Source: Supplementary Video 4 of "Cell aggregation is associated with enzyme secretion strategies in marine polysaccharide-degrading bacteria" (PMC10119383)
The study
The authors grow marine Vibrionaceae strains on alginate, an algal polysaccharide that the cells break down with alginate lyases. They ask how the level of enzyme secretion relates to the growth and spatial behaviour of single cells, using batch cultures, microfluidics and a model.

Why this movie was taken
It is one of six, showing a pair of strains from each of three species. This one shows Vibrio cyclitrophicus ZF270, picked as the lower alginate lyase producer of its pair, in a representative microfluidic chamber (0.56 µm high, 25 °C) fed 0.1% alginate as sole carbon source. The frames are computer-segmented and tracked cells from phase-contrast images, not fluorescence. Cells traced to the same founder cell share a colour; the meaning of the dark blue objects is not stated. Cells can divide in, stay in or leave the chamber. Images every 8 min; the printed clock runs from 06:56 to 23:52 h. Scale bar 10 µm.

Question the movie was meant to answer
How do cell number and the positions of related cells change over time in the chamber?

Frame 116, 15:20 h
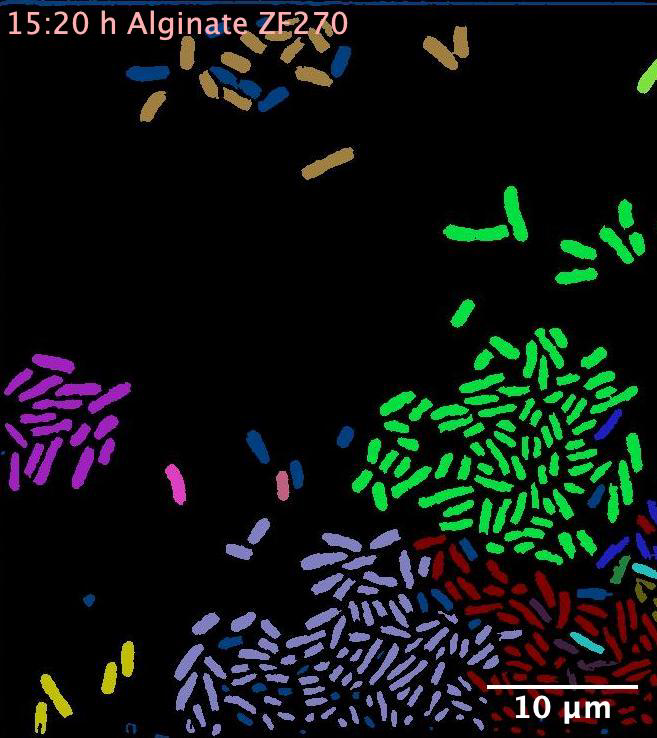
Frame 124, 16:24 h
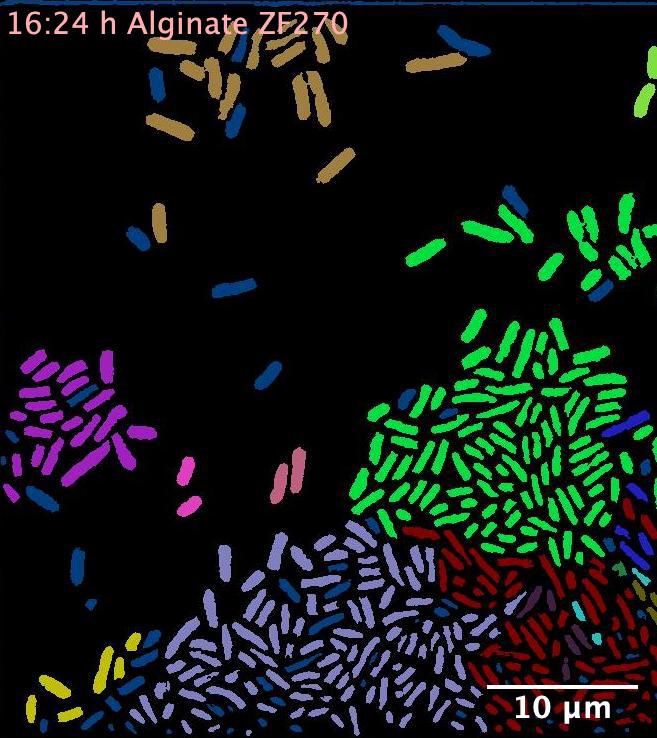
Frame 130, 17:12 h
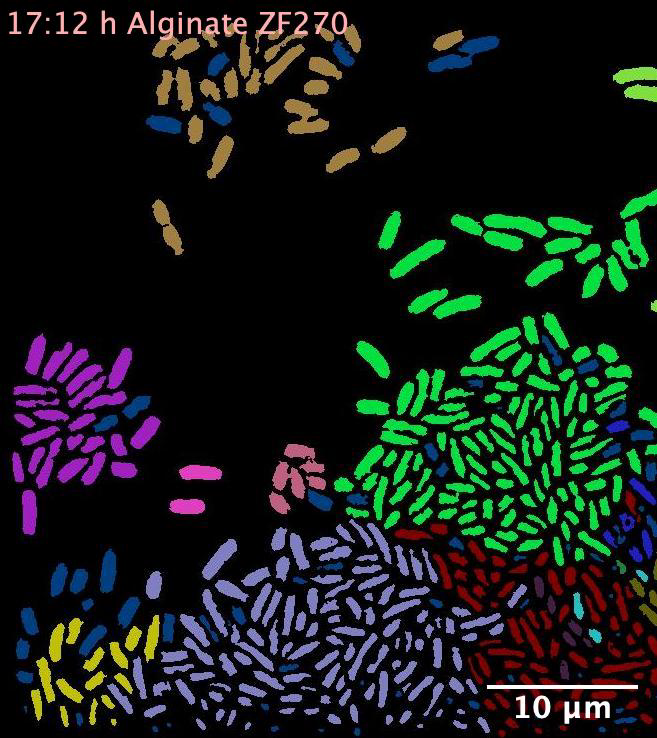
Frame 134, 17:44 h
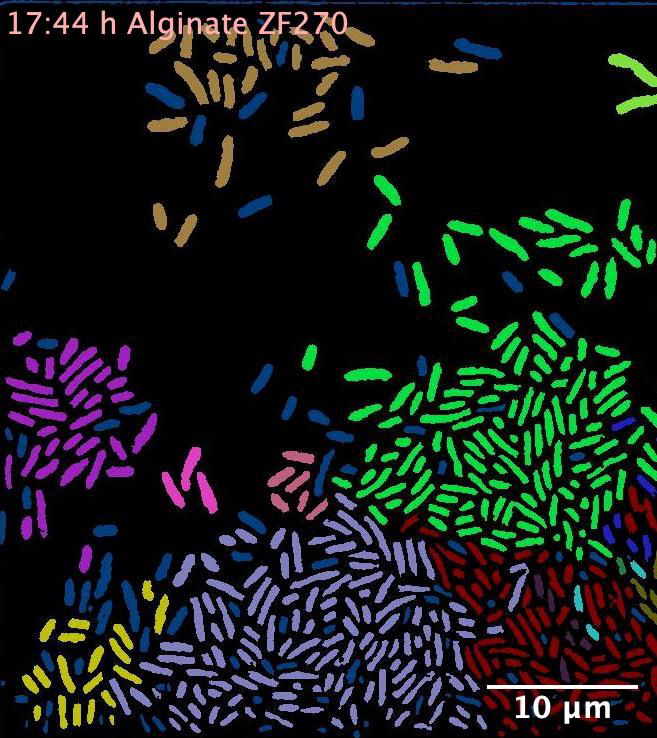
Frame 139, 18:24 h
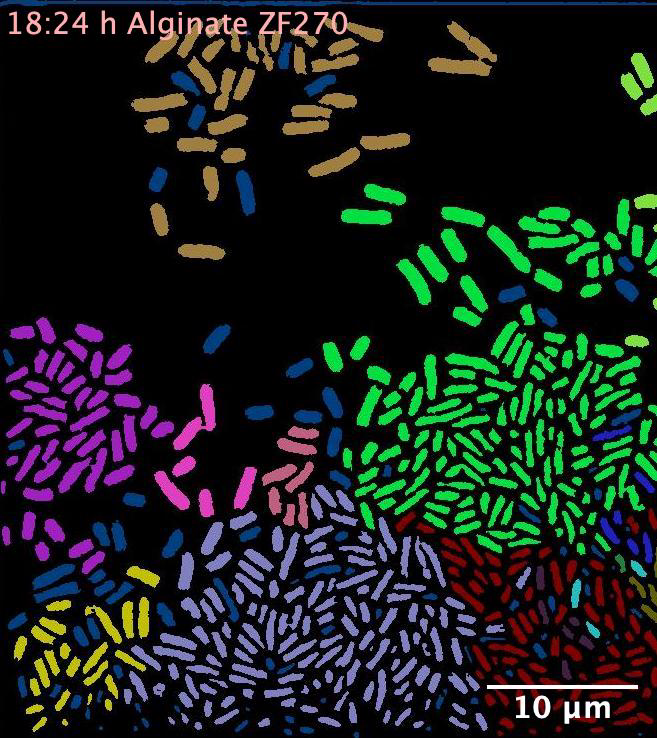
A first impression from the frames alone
Uncrowded cells also slow to less than half their earlier growth rate. The lone cell elongated with a doubling time near 95 min and divided after about 85 min before 15:00. The four relatives beside the upper clone, still with open space around them, lengthened from about 2.1 to 2.7 µm between 18:32 and 19:52 (doubling about 3.5 h) and took about 2.1-2.9 h to divide. Their seven daughters had not visibly divided by 23:52. Local crowding cannot be the whole cause. Inference: a chamber-scale limit develops, such as falling alginate or oxygen as total biomass rises, an accumulating product, or a switch to a slow-growing or motile state. The two measurements are on different cells in different places, so lineage or position effects remain possible.

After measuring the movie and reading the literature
Uncrowded cells slow down too
In one chamber of alginate-eating marine bacteria, cells with open space around them slowed two- to three-fold over about ten hours, so local crowding is not the only brake; whether the cause is shared food shortage or simply elapsed time is untested.

The test that would settle the cause could not be run: there is no sparse ZF270 chamber, no medium switch and no substrate measurement. What follows confirms an observation in one chamber and leaves its mechanism open.

These bacteria cut alginate outside the cell, so neighbours share the products. The paper shows growth first improving and then worsening as a chamber fills, and describes the downturn as competition within aggregates. The first reader noticed that cells in open space also slowed.

They do. The early lone cell lengthened at 0.51/h; all four satellite relatives later lengthened at 0.21-0.28/h and took 2.0-2.8 h to divide. The satellite also supplies its own control: at that spot two earlier tracks grew at 0.41 and 0.47/h, three next ones at 0.32-0.54/h, and eight of eight long tracks in the last generation at 0.08-0.22/h. Across the chamber, isolated cells fell from a median of 0.55/h at 8-12 h (13 cells) to 0.20/h at 18-20 h (8 cells) and 0.24/h at 20-22 h (6 cells). After 18:30, none of 24 isolated measurements from 15 tracks reached the 90-minute doubling that would have refuted the claim.

Several results limit this. Crowding still matters: at 20-22 h crowded cells grew at 0.11/h, half the isolated rate. Isolated cells level off at 18-22 h. Early isolated cells already varied from 0.05 to 0.71/h, one lone neighbour grew at 0.36/h, one later isolated window read 0.82/h, and two short late satellite tracks read 0.29 and 0.49/h as the masks thickened.

Crowding alone is thus insufficient. A chamber-wide shortage of alginate products is my best guess, at about even odds. It fits Fig. 4B, the paper's model and faster late growth near the top. The strongest counter-evidence is the sparse 9ZC13 chamber: its isolated cells halved, 0.29 to 0.15/h, while cover rose only from about 4% to 12%. A time effect along a shared feed channel could do this, and the chambers do share channels. Two of five other movies show the trend clearly; three are unclear, and all are different strains. A motility switch is unlikely.

The nearest known result is the source paper's own whole-chamber decline. What is left as new is modest: in this chamber the decline reaches cells outside the aggregates. Fig. S5, the closest supplementary panel, could not be opened.

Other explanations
1. Time-dependent cause shared by the chip or feed channel (upstream growth, ageing medium, light dose, slow adaptation): about 35%. For: two other movies clearly decline with clock, including sparse 9ZC13; the seven chambers per strain share two feed channels. Against: strains differ in timing and extent. Untested.
2. Oxygen shortage or accumulating product: about 10%. Untested; the paper's model assumes sufficient oxygen.
3. Switch to a motile slow state: about 3%. Tracked isolated cells move less late (0.24 to 0.10 um per frame), but swimmers leave the tracks. In ZF270, digested alginate triggers motility with faster, not slower, growth.
4. Local crowding alone: not sufficient, since isolated cells slow too; but it is a real part, up to a factor of two late.
5. Segmentation, tracking or selection: about 2% as the whole effect; two segmentations and longer time to division agree. Fixed 7-frame windows favour cells that stay in place.

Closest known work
Nearest: PMC10119383 (source, opened): same strain, same experiment; whole-chamber growth falls as cell number rises. Left as new: at low local density the cells slow too, in the one ZF270 chamber shown.
PMC11493405 (opened, passages): same strain; slow single cells until large groups form, digested alginate speeds growth and triggers dispersal; no late slowing of uncrowded cells in the passages seen.
PMC6792450 (opened, passages): competition inside dense alginate-degrading aggregates through polymer and oligomer counter-gradients; not outside them.
PMC13059767 (opened, passages): cells in slow flow deplete nutrients and make gradients; other species and substrate.
PMC13246870 (search abstract only): rising biomass sharing one supply lowers growth rate.

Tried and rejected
My first cover values for other movies were too low: the brightness cut-off missed dark-coloured clones. I recomputed cover and isolation at a lower cut-off; 9ZC13 ends at about 12%, not 9% (10-21% depending on cut-off without clean-up). The rates of the dark clones themselves are still missing. My earlier claims of repetition in all five movies, and of uncrowded cells slowing almost as much as crowded ones, are withdrawn. Also: no duplicate frames; an empty failed run; area-based rates too noisy; the linear regression favouring clock over density (-0.096 against -0.018) cannot separate time from biomass and is not used as evidence for cause.

